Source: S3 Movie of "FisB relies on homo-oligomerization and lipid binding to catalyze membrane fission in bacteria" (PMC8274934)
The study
The authors study FisB, a Bacillus subtilis membrane protein needed for the membrane fission step that ends engulfment of the forespore during sporulation. They ask what determines where FisB goes in the cell, testing among other factors the cell wall synthesis machinery.

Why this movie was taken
It is the untreated condition of the cell wall test. Strain BMB014 carries mGFP-FisB under an IPTG-inducible promoter; cells were grown in CH medium, induced with 1 mM IPTG for 2 hours, washed in PBS and placed on a 2% PBS agarose pad. Companion movies show the same strain with fosfomycin, which blocks cell wall synthesis, and cells expressing GFP-Mbl with and without the drug. The single grey channel is mGFP-FisB, imaged by TIRF (488 nm excitation, 100 ms exposure), so mainly signal near the coverslip is seen. One field with many cells; 1 frame per second, 20 frames in the file, no printed clock. Scale bar 5 µm. Whether this file was corrected for bleaching is not stated.

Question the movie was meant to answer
How is GFP-FisB distributed in untreated cells, and does its signal move over time, and if so how?

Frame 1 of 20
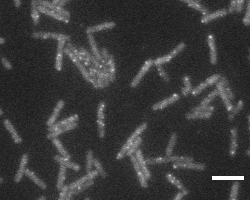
FisB sits in the cytoplasmic membrane of these *Bacillus subtilis* rods, anchored by a single transmembrane helix with most of the protein outside the cytoplasm, between membrane and wall. In sporulation, the mother cell normally makes it, and other work shows that it gathers at the narrow membrane neck left at the end of engulfment, where fission releases the forespore. Here IPTG drives mGFP-FisB in cells from growth medium, so it can be watched without that neck.

The test is whether wall synthesis moves FisB. In growing rods, MreB-family filaments such as Mbl travel with the synthesis enzymes around the cell circumference, at tens of nanometres per second. FisB coupled to that machinery should make steady, directed runs across the cell width; FisB free in the membrane should wander, and FisB held by something fixed should stay put.

At this moment the cells carry FisB as a weak signal over the whole membrane facing the coverslip, plus small brighter spots, probably clusters. Several spots lie along the isolated rod below the large group of packed cells, and many more within that group; some sit near cell ends, but no single site dominates. Brightness differences between cells may reflect expression or closeness to the coverslip. One frame cannot show motion.

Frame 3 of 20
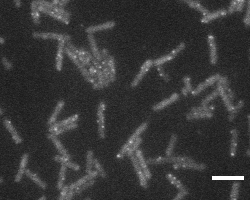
FisB clusters shift and flicker over a second or two, but mostly around sites they already occupied, while the cells stay essentially in place. In the isolated rod below the packed group, spots near the upper end and in the lower half can be found in all three frames; the clearest lower-half spot moves about 0.35 µm along the cell. At the upper end of the lone far-right rod, one bright spot shows as two close neighbours for a second and then as one elongated spot, so more than one cluster may sit there. Over the whole field, about two thirds of the bright spots have a spot within 0.23 µm of their place two seconds later, far more than chance would give.

A membrane protein diffusing alone, even slowly at about 0.04 µm²/s (PMC7468405), would move roughly 0.4 µm in one second. Spots this steady are therefore probably assemblies of several FisB molecules that diffuse slowly. Some changes in brightness may be noise, bleaching or clusters passing around the cell's side beyond TIRF reach. Mbl-like motion would carry a spot less than about 0.1 µm in two seconds, so this interval cannot exclude it, but no steady run across a cell is visible yet.

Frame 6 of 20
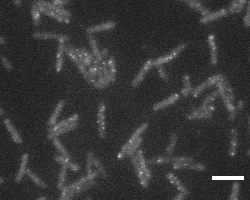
FisB now looks like a set of slow assemblies of differing steadiness in the same membrane. Some spots hold their place through these three seconds: one near the middle of the packed group, two at that group's right edge, those at the upper ends of the isolated rod below it and the lone rod to the far right, and one at a cell tip in the lower central cluster. The isolated rod's lower half also keeps its spots: two on one flank draw together for a second and then separate again, while one on the opposite flank stays where it was. Between such sites, fainter spots brighten and fade, partly through noise.

These shifts of a few tenths of a micrometre in no shared direction suit clusters that diffuse slowly or are briefly confined. The near-stillness of the steadiest spots does not yet rule out Mbl-like motion, which would carry them only about 0.1 µm in this time; over the whole movie it should become measurable. No spot shows a steady run across a cell.

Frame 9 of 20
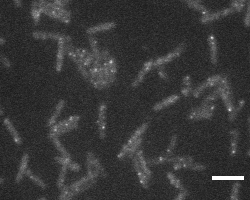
FisB assemblies keep changing brightness at sites they already occupy, with no shared direction of movement. The slow spots at the upper end of the lone far-right rod, in the middle of the packed group and at the upper part of its right edge are still there, within about a spot's width of their earlier places, while the lower of the two right-edge spots has dimmed. The cell-tip spot in the lower central cluster has also lost about half its brightness, so a pole does not hold a constant amount of FisB. The diffuse signal fell only about a tenth in this time, so steady bleaching is unlikely to be the only cause; part of the cluster may have spread, left TIRF reach or bleached in a step.

Other FisB spots become prominent within a second or two, in the lower half of the isolated rod and near the lower end of the angled cells to the right. Both brighten where FisB spots sat in the first frames, so clusters probably gather again or return toward the coverslip there. Three seconds of Mbl-like travel would still be only about 0.1 µm, so the slow spots alone do not exclude it, but no FisB spot makes a steady run across a cell.

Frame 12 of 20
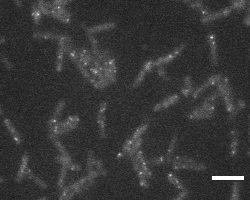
FisB clusters rearrange within small membrane patches, while a few assemblies stay almost still. In the isolated rod, the bright lower-half spot loses about 40% of its brightness within a second, yet FisB stays at that site as one or two weaker spots. At the upper-left corner of the packed group, two neighbouring FisB spots give way to one brighter spot; the clusters may have met, though overlap below the resolution limit would look the same.

The spot at the tip in the lower central cluster has brightened again. Bleaching alone therefore cannot explain its earlier dimming, and FisB probably stayed there, fluctuated or returned.

The upper-end spot in the lone far-right rod has held its place for about 11 seconds, when Mbl-like travel could have carried it a few tenths of a micrometre. That argues against steady transport there, but its position near a pole, which MreB filaments rarely enter (PMC5854468), makes it a weak test. A spot on the side of a lower rod in the lower central cluster is a better one: away from the poles, it has stayed within a few tenths of a micrometre of its starting place, shifting back and forth. No directed run across a cell is apparent.

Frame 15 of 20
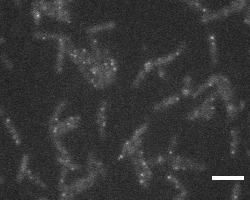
FisB assemblies keep wandering locally and redistributing, and this interval gives a better test away from the poles. At the right edge of the packed group, one dominant spot gives way over two seconds to several dimmer neighbours, as if a cluster broke up or others moved in beside it. The spot in the middle of that group blurs for a second, then sharpens at nearly the same place, so some "persistent" assemblies probably fluctuate or exchange FisB.

In the lower central cluster, the tip spot and another farther along appear to shift by a few tenths of a micrometre in uneven steps, if each is the same assembly. Such steps are faster than Mbl-like travel and suit diffusion. The lone far-right rod's upper-end spot remains in place, about 14 seconds after the start, so mobility is not uniform. Still no FisB spot makes a steady run across a cell.

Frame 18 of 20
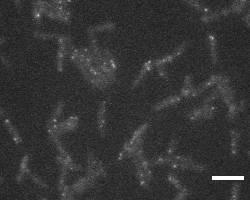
FisB clusters appear to part, meet or pass each other within small patches of membrane, even where the signal looked fixed. At the upper end of the lone far-right rod, the long-lived spot resolves into two close neighbours for a second and then becomes one elongated spot, much as it did at the start of the movie; a companion farther down the rod dims to about half. That site probably keeps several FisB clusters jostling nearby rather than one assembly held in place.

The tip spot in the lower central cluster likewise gives way to two dimmer ones, whereas separate spots at the packed group's right edge draw into one elongated spot. In the isolated rod, one spot just below mid-cell dominates for two frames, then dims in place, with a weaker spot below it.

These changes take a second or two and go in no common direction, which favours diffusion with local confinement over Mbl-like transport. Bleaching and limited resolution could mimic some splits and dimmings. Still no steady run across a cell.

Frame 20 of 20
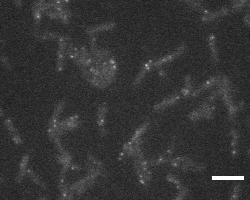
FisB ends the movie as it began, as clusters that keep rearranging over short distances in the membrane. At the packed group's right edge, the elongated spot holds for a second and then resolves into two, undoing the apparent merger. At the upper-left corner, two neighbouring spots give way to one brighter spot. In the lone far-right rod the dimmed companion spot briefly returns. In the isolated rod, the spot just below mid-cell brightens again near its earlier place, while the long-lived spot in the middle of the packed group has faded.

Such reversals suit small clusters diffusing, sometimes confined, better than transport. Over 19 seconds, Mbl-like motion at 20 to 50 nm/s would cover about 0.4 to 1 µm, up to a cell width. Instead, FisB spots followed over several seconds spread in proportion to time or more slowly, at about 0.0025 µm²/s, where steady runs would make the spread accelerate. FisB therefore probably does not ride the wall-synthesis machinery, although a small riding fraction could be missed at one frame per second.

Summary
FisB is a membrane protein with a single transmembrane helix, here made from an inducible promoter in cells washed into PBS. The cells carry it throughout the 19 seconds as a weak membrane-wide signal plus small brighter spots, probably clusters. Most bright spots recur close to their place from one second to the next, about 80% within 0.23 µm, and about half still have a spot that close after five seconds. Meanwhile they change brightness and make irregular shifts, as expected of clusters diffusing slowly, at about 0.002 to 0.004 µm²/s. Some sites are occupied to the end: the upper end of the lone far-right rod, the lower end of the rod below it, the side of a rod in the lower central cluster, and a corner of the wedge-shaped group below the angled cells, where the spot stays within about 0.15 µm of its start. A site in the middle of the packed group lasts until about 17 seconds. Some sites show apparent splits and mergers, from the second frame on and most clearly after 14 seconds, and several reverse. The diffuse signal falls by about 60%, so bleaching contributes to losses. No spot visibly makes a sustained run across a cell.

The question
Untreated cells distribute FisB as weak membrane signal with scattered clusters along their sides and near their ends. The clusters move by short, irregular shifts without a common direction, and some are locally confined. Frames 1 to 3 show sites persisting through flicker, frames 1, 6, 12, 15 and 20 the recurring sites, and frames 15 to 20 the apparent splits and mergers. Their spread grows in proportion to time or more slowly, as for diffusion in a confined space. In the companion movies, GFP-Mbl spots on the same kind of pad spread at an increasing rate, as directed motion does, at roughly 10 to 20 nm/s, and nearly stop with fosfomycin; FisB spots keep spreading in fosfomycin, perhaps somewhat more slowly. Together these make Mbl-like transport of FisB unlikely. One-second sampling leaves some spots wrongly linked, and a small riding fraction could be missed. The field drifts by only about 0.1 to 0.15 µm.

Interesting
1. FisB spots recur near some cell ends, including the upper end of the lone far-right rod and the lower end of the rod below it. Poles might hold clusters through lipid composition, curvature or slower exchange. Recurrence is certain in these cells, enrichment is not. Test by mapping spots along many cells, with a neutral membrane protein and cardiolipin-deficient cells.

2. A bright FisB site lies where two angled rods meet end to end. It is occupied from the first frame, stands out more as the cells dim, and resolves into two or three spots by the end. FisB could favour new poles or a division site, but overlapping membranes could also brighten it. Confidence is low. Test with a membrane dye and three-dimensional imaging.

3. FisB clusters outlast the diffuse signal: long-lived spots lose about 40% of their brightness while the diffuse signal loses about 60%. They might be stable assemblies holding many copies, or be replenished by exchange. The growing contrast is clear, though following only long-lived spots favours it and uneven bleaching could add to it. Test by bleaching single clusters, with faster two-colour tracking to tell true mergers from close passes.

